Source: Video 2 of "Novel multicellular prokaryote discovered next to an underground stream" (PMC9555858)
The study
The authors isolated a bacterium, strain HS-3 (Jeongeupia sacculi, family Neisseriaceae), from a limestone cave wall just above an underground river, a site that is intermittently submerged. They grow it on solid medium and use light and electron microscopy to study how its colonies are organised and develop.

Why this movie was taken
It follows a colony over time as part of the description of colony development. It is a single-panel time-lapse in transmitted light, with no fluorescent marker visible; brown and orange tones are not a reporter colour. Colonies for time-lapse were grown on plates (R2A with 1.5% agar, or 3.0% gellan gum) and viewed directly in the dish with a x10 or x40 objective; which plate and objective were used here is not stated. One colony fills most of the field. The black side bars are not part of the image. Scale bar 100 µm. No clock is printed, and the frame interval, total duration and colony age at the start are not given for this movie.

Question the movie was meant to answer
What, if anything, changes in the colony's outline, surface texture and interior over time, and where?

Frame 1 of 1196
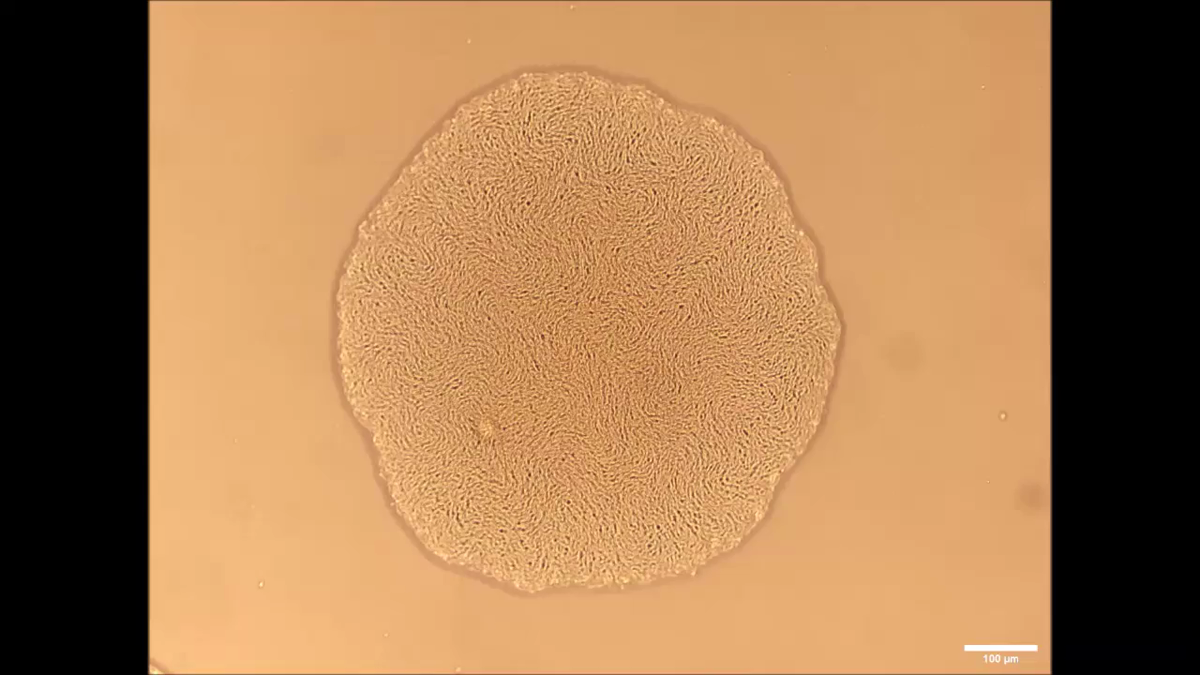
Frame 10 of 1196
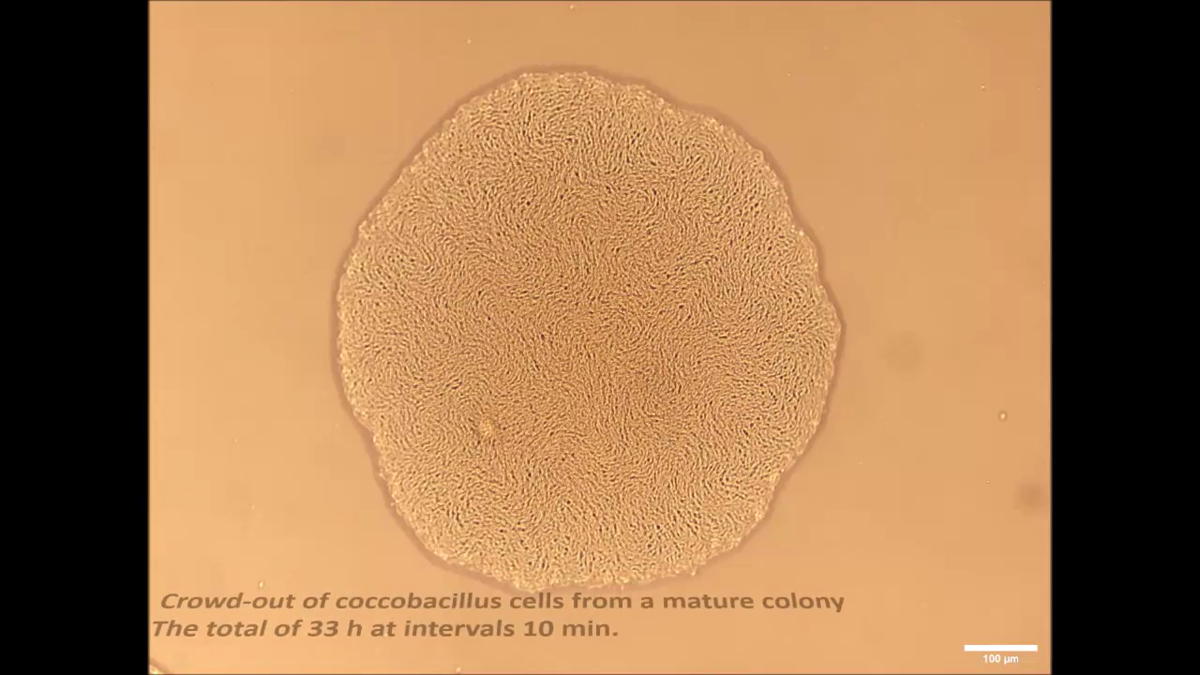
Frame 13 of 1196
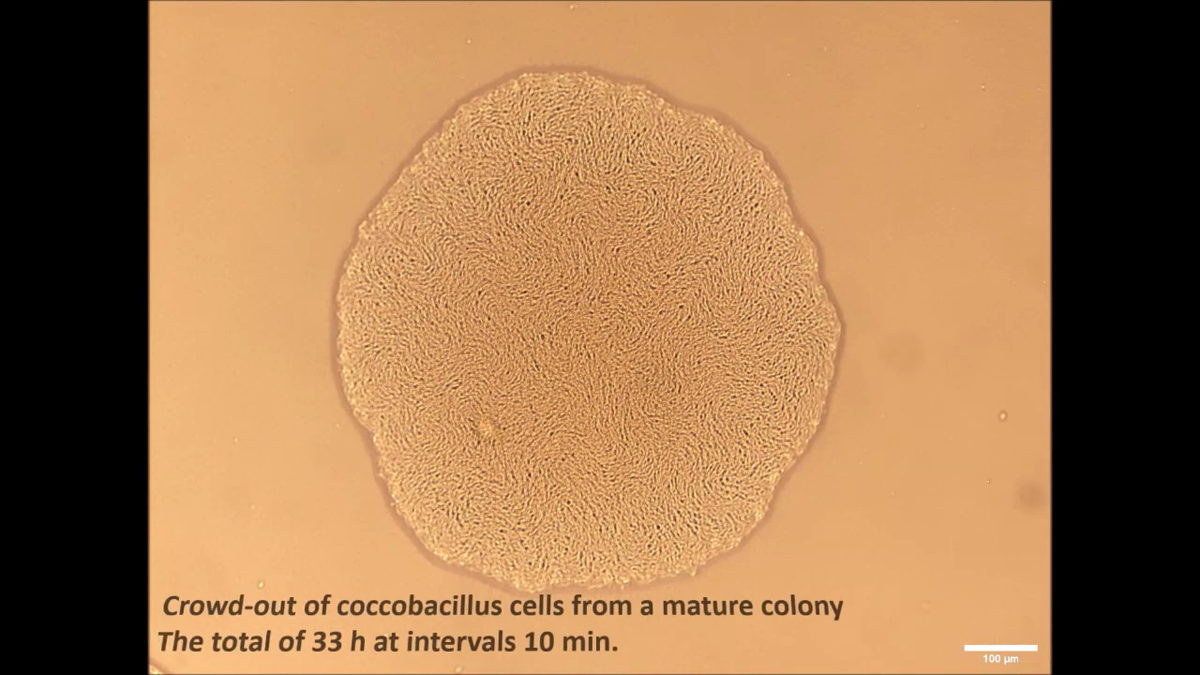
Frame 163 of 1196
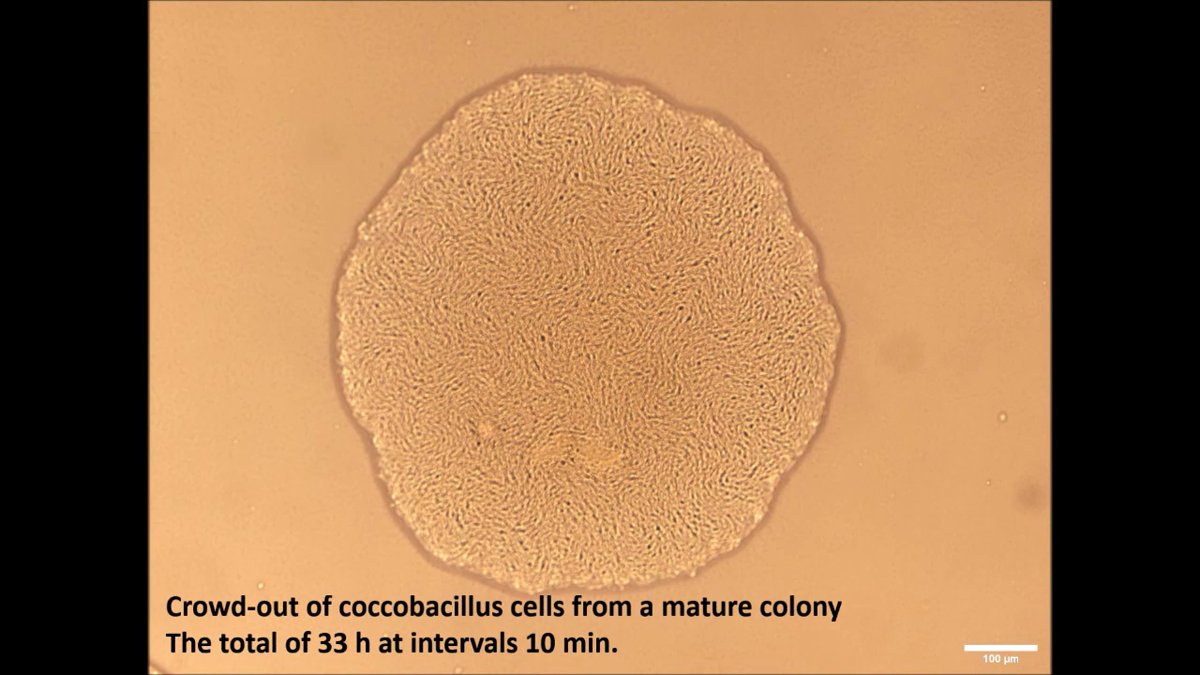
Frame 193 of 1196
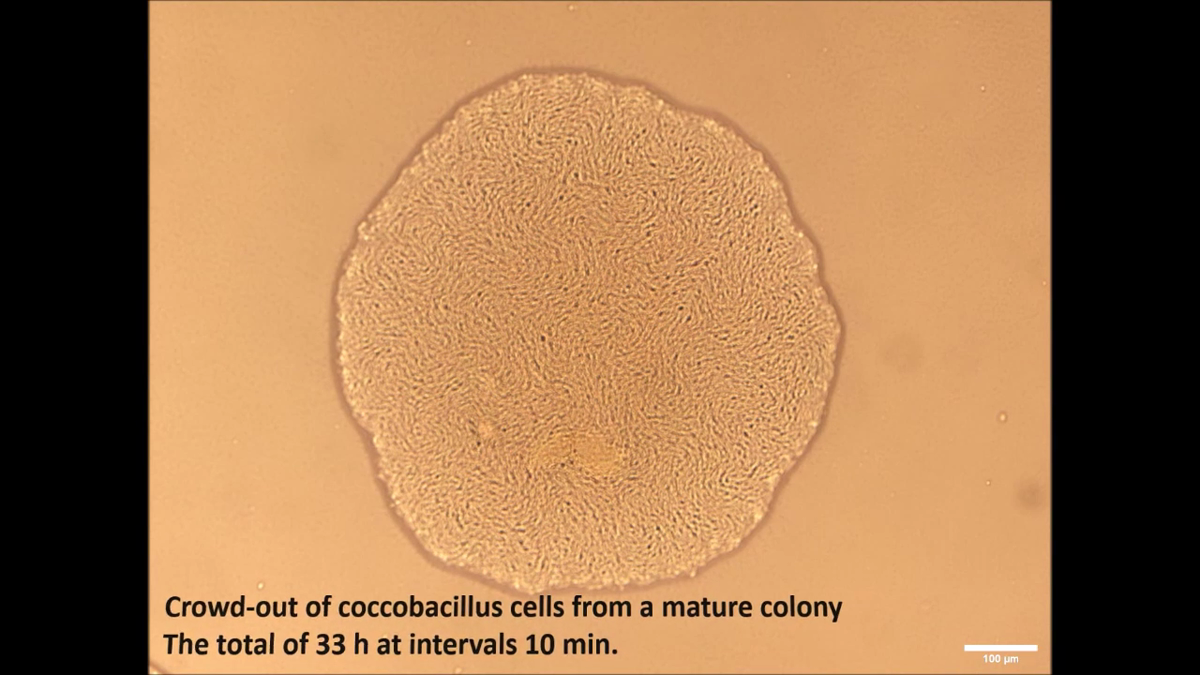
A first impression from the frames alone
A pre-existing spot predicts the later junction and is never overgrown or carried away. The spot is present before any domain appears, barely enlarges, and hardly moves while masses grow on several sides. From about frames 477-634 it remains a locally brighter, relief-like feature inside strongly light-blocking material, so it may be a thin place, pore, pillar or attached particle through the layer. Bundles converge on it. The early defect may both anchor the layer and set where the domains meet. A topological defect of the aligned cells is one option; a trapped grain is another.

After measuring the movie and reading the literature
Fixed speck beside a later meeting of domains
In the one colony that could be examined, the single most conspicuous speck inside the resting colony stayed nearly still while cells were pushed past it, and the one traced meeting point of the borders between growing masses formed beside it; whether the speck causes this is untested.

The link between early speck and later junction rests on one speck and one traced junction in one colony. No other movie can test it, and the deciding tests (beads, depth imaging, more colonies followed from rest) cannot be run here. The proposed topological-defect origin was tested and not supported.

What is seen is solid enough. In the resting colony one pale speck stands out inside, at 9-11 standard deviations against about 3.5 for the next interior blob; only edge features outranked it in a cruder frame-1 search. Coccobacillus masses then grow around it and squeeze the filament sheet into seams. On its row, texture to the right has been displaced 13-44 pixels by frame 401, and the kymograph shows cells sweeping across its position. The speck remains within about 4 pixels of its start once plate drift is removed. A patch tracker placed on it did slide away, and its continuity during the sweep, frames 301-421, is the weakest link. It stays 10-23% brighter than its ring while its absolute brightness halves: never hidden, rather than never covered.

The seams meet 8-14 pixels from it. About 0.3-1.1% of the mass area lies that near the junction, but seams were hand-traced after the fact.

What it is remains inferred. A plate-fixed inclusion or attachment point fits best. Video 1 supplies a partial control: swallowed grains stay in place while filaments flow past, two by eye and one measured. Yet those grains are sharply refractile and this speck is not. A stalled daughter-cell nest or a thin place is possible.

Whether it anchors or steers anything is untested, and some evidence is against. The diagonal seam is almost as still 75 pixels away. Its 2-4 pixel bow towards the speck is no larger than its scatter. Another internal boundary appears without a standout speck (by eye). The vertical arm settles towards the speck between about frames 601 and 633, just where focus changes.

The paper shows such seams in other colonies as Nile-red walls between green clusters but, in what I read, never mentions the speck or what sets junctions. The nearest opened work shows that obstacles fix where expanding fronts meet. What is left is a single candidate case of that known kind inside a filament sheet: observation confirmed, anchoring unproven, prediction 1 of 1.

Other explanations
1) Coincidence of where masses met: about 40%. For: n=1, seam still away from the spot, another boundary without a speck, hand-set junction. Against: 0.3-1.1% area chance for the top independent blob. This concerns the junction, and is compatible with any identity of the speck.
Identity of the speck: 
2) Stalled coccobacillus nest, about 15%. For: nests begin pale, e.g. 1.04-1.07 of surround at (484,385), frame 201. Against: the spot is 12-14% brighter then, present from frame 1, does not grow. 
3) Pore or thin place, about 15%; not separable without depth. 
4) Topological defect, about 5%. Winding is 0 at most small radii, mostly -1/2 at 17-24 px, and changes with radius and smoothing; nearest defect 13.5-17.8 px away, as near for 22-60% of random points. The -1/2 reading at intermediate radii is fairly repeatable and could be a response to an inclusion. 
5) Optical dirt, about 5%. Camera-fixed dirt is disfavoured by drift; spot and colony texture both sharpen on refocusing (10.5 to 12.7; 15.5 to 19.8), though the measured seam patch does not (9.0 to 8.5). Dirt on the dish is not strictly excluded.

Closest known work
Nearest opened: PMC4690605 (passages): an isolated obstacle kinks an expanding front, and in bacterial expansions sectors meet just behind it along a straight boundary. Same: a fixed obstacle decides where growing fronts meet. Differs: outer fronts of phage and bacteria with many replicates and designed obstacles. Left as new here: one possible instance for internal daughter-cell masses in a filament sheet, unreplicated. 
PMC6533293 (opened, passages): in B. subtilis chaining biofilms, defects control stress and start three-dimensional sporulation sites; intrinsic defects, not a speck. 
PMC9555858 (source, opened): walls between clusters, no speck. PMC9553208 (Insight, opened): a central pore on submersion, different event. PMC13506060 (opened, passages): bacterial chains pinned at surfaces buckle differently; no masses or seams. 
Abstract only: PMC6513619 (front pinning), PMC11754464 (layer formation, Myxococcus), PMC5863959 (cell death and wrinkles).

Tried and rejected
Defect-charge map: no stable charge, ordinary distance to nearest defect. Seam kink: 2-4 px bow towards the spot after 601, not separable from scatter. Spot patch tracking through 301-481: slid with moving texture. Blob ranking without edge exclusion: spot fourth in frame 1, absent from the top eight in frames 31 and 201. Dark background blobs as camera references: unusable, and one dust track failed. Vertical seam at y=400 in early frames: contaminated by the diagonal seam, so foot migration rests on images. Video 1 flow tracks: mostly poor correlation. Scale-bar detection failed.

